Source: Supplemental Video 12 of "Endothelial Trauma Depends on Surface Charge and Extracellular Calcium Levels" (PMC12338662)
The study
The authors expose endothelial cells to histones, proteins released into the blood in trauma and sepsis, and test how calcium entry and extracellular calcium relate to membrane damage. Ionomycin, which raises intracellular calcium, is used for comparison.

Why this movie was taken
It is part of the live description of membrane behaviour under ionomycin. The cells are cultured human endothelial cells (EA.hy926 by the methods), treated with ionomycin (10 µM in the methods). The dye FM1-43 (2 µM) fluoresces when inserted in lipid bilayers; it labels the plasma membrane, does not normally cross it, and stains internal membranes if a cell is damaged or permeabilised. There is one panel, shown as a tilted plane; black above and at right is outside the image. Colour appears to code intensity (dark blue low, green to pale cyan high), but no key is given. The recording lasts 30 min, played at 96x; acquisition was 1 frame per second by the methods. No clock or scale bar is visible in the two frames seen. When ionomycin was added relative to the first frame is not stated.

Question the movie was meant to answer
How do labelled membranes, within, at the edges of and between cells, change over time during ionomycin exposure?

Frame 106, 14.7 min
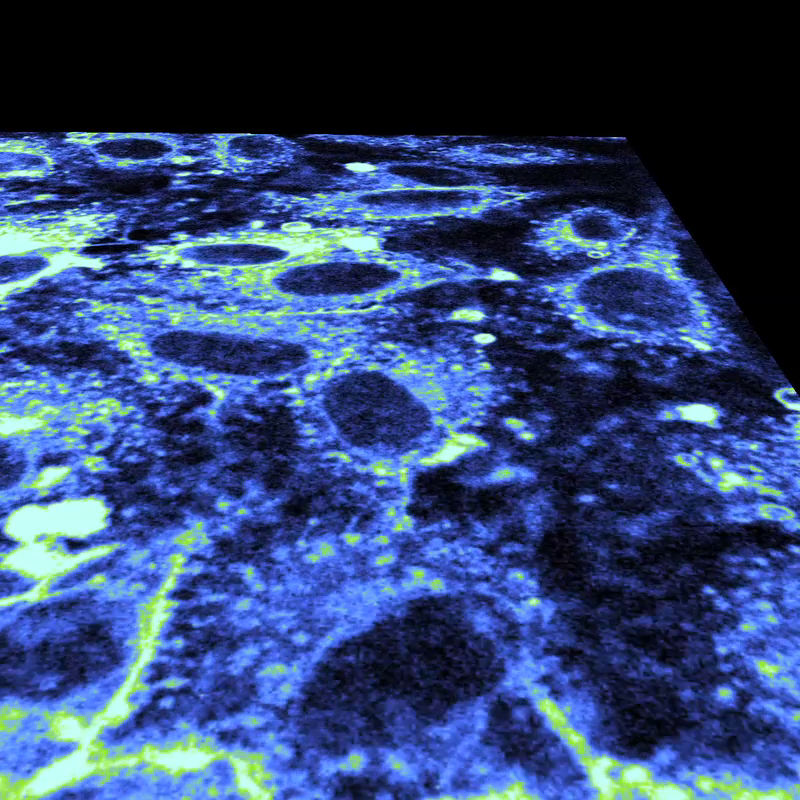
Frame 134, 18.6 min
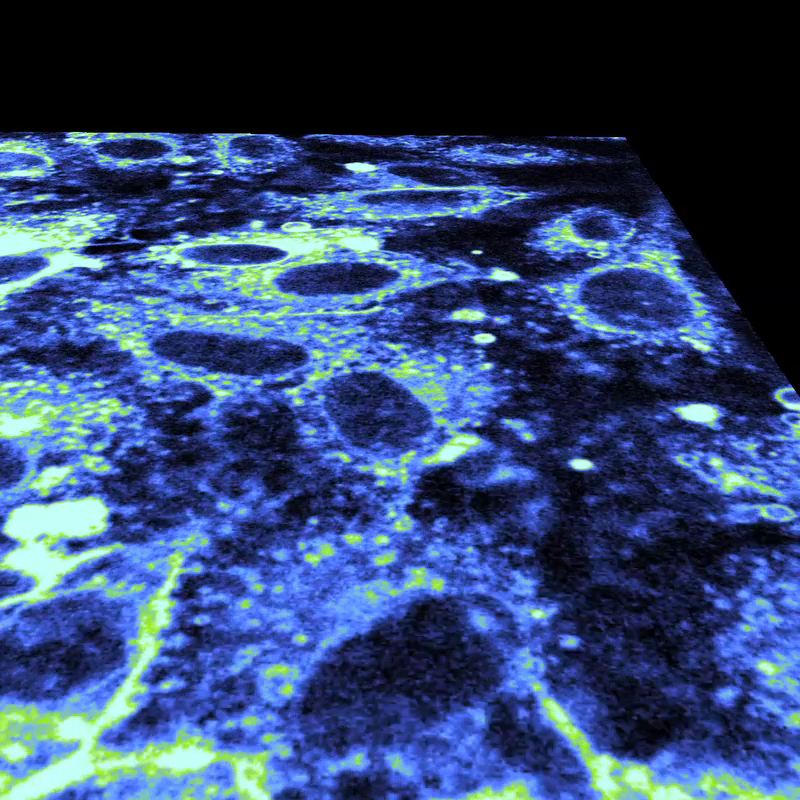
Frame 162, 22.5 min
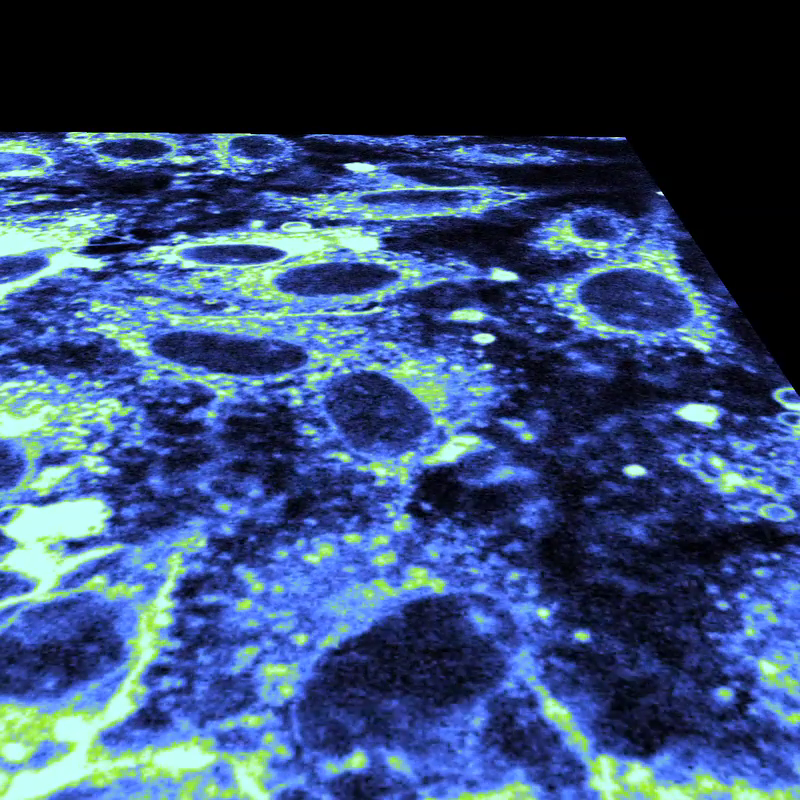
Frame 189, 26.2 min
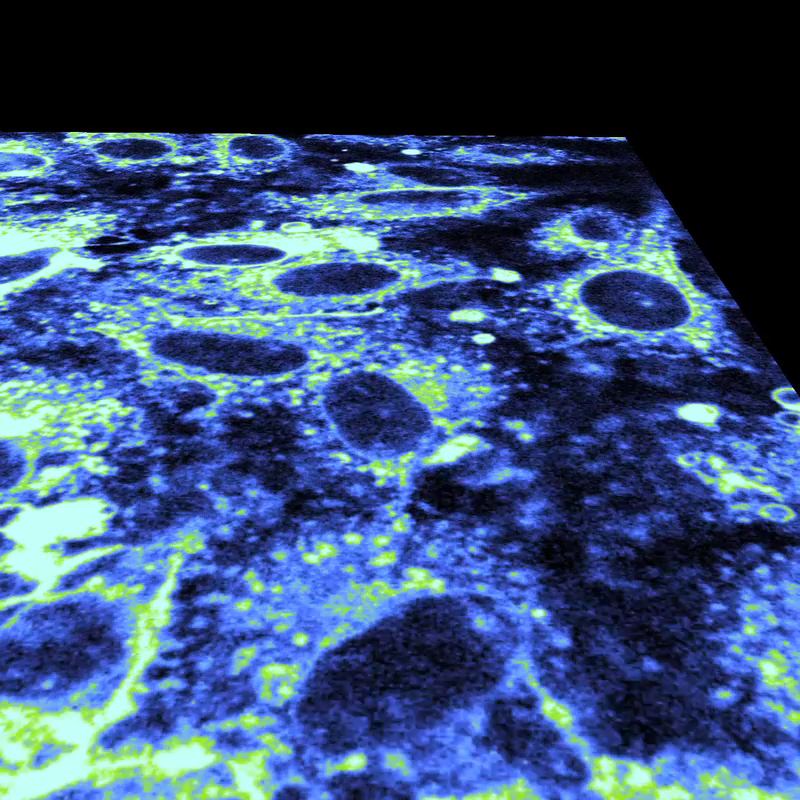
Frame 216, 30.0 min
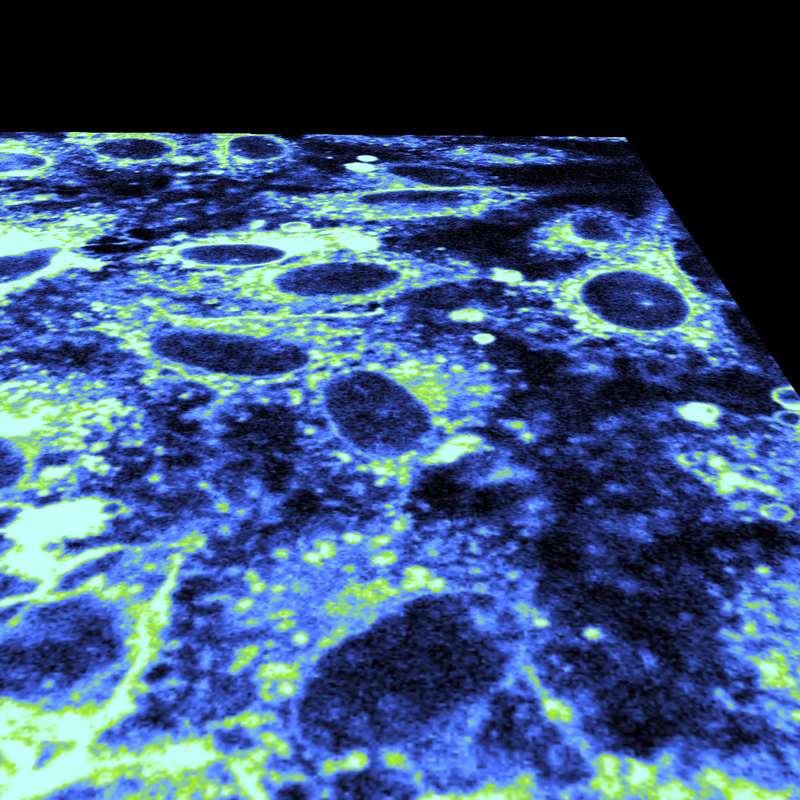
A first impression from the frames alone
One cell develops a sharp, bright nuclear rim late, out of step with most neighbours. After about 20.5 min this cell's nuclear outline becomes a smooth, bright oval, the haze over the nucleus clears and its cytoplasm brightens faster than nearby cells. Most other nuclei do not sharpen in step, so a whole-field focus shift is unlikely. FM1-43 normally stays out of the nuclear envelope and ER, so a late single-cell switch could mark a threshold: dye reaching the envelope through a small leak, a channel or endosome-to-ER traffic, or perinuclear vesicle crowding with cell rounding. It is the clearest sign that cells sharing one bath follow different courses. The route is inference.

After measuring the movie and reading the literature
Dye outlines one cell's nucleus later than others
As a membrane dye fills calcium-overloaded endothelial cells, all 8 traceable nuclei here gain a brighter edge; one of them also becomes crisper and narrower after about 20 minutes, an uneven-timing version of dye filling that the paper already shows.

The tests that would decide the cause, repeated Z-stacks with an envelope marker and a vehicle recording, are not available, so only the timing and shape of the change can be judged.

The cell at the far edge does what the first reader saw. Early on its nucleus is a hazy, ragged oval; by the end it is a clean dark oval with a smooth bright border. Its edge slope creeps up for 19.5 minutes, then rises about four times faster, while the nuclear profile loses about 16% of its area and its haze thins (50 to about 44 in one region; only 54 to 50-52 in another). A partial rim is already visible from about 15 minutes, so this is an acceleration, not a switch from nothing.

Is it alone? All eight traceable nuclei in this field, and six of six in a second ionomycin recording, gain a brighter edge. Much of that is simply more dye. Corrected for contrast, the edge becomes crisper in only two of eight here, the target and one nucleus (N3) whose rim was complete by about 15 minutes, and in none of the six elsewhere. These two also narrowed most. One other nucleus bends weakly at the same time, and two nuclei in the second recording accelerate from about 8 minutes. The first reader was therefore right that most neighbours do not crispen in step, and right that cells sharing one bath differ; a single-cell threshold does not follow.

Different timing argues against a whole-field focus change, and sideways drift is small. Movement of this one cell through the fixed section remains possible. Against a large shift, the same puncta persist through the bend; for dye gain, the rim and cytoplasm nearly double, though narrowing may inflate the latter. I favour gradual staining of internal membranes plus late shape change. That the rim is nuclear envelope is inference.

The paper covers most of this. It says FM1-43 stains internal membranes of damaged cells and that ionomycin fills most cells between 20 and 30 minutes. Figure 2C shows many outlined nuclei, Figure 2B buffer none, and Figure 3B shows staggered single-cell rises. It does not name the rim. Entry of FM dyes through permeable membranes, and endosome-to-ER traffic, are described in hair cells.

What is left is one clear example of a late crisp edge coupled with nuclear narrowing.

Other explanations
1. Purely local height or shape change, rim always equally stained (about 15%). For: narrowing, haze loss and crispening together in the target; crispening only in the two nuclei that narrow most. Against: rim peak 115 to 207 and cytoplasm 2-fold with the same puncta kept, so dye gain is also needed.
2. Whole-field focus shift as main cause (about 3%). Against: bends at different times in different nuclei; 6 of 8 do not crispen; gradient/mean falls smoothly. The smooth fall means slow drift cannot be excluded as a contribution.
3. A true single-cell threshold, such as a sudden leak or channel opening (about 9%). For: the bend in 1 of 8, and crispness unlike most neighbours. Against: a partial rim precedes it, and other cells accelerate too. Untested directly.
4. Perinuclear vesicle crowding alone (about 3%). For: bright puncta pack round the nucleus. Against: the final rim is smooth and continuous (CV 0.09).

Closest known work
Nearest: PMC12338662 (source, opened). Same cells, dye and ionophore; it shows outlined nuclei and plots staggered filling. Left as new: only the timing of one nucleus's crisp edge together with its narrowing.
PMC3914975 (opened): FM1-43 rapidly permeates inner hair cells, even on ice. Same: non-endocytic entry fills the cell. Differs: hair cells, no ionomycin, no rim onset.
PMC6538584 (opened): endocytosed FM4-64 colocalises with an ER marker in outer hair cells. Same: an endosome-to-ER route is documented. Differs: cell type, dye, stimulus.
PMC1779769 (opened): FM1-43 permeates mechanosensitive channels and fills the cytoplasm but not the nucleus. Differs: sensory neurons.
PMC4942495 (not opened; search listing): laser wounding followed by dye entry over time.

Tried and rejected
My own first claim that most nuclei 'sharpen': narrowed to 'brighten at the edge', because contrast-normalised slope rises in only 2 of 8 here and 0 of 6 elsewhere. Whole-field focus or sideways drift as main cause. Duplicate frames as the source of the bend. The small neighbouring nucleus was dropped because its trace failed. Cell C's last radius in media-8 (0.86) looks like a trace error and was not used. Searches for FM1-43 at the nuclear envelope after injury gave no direct match.

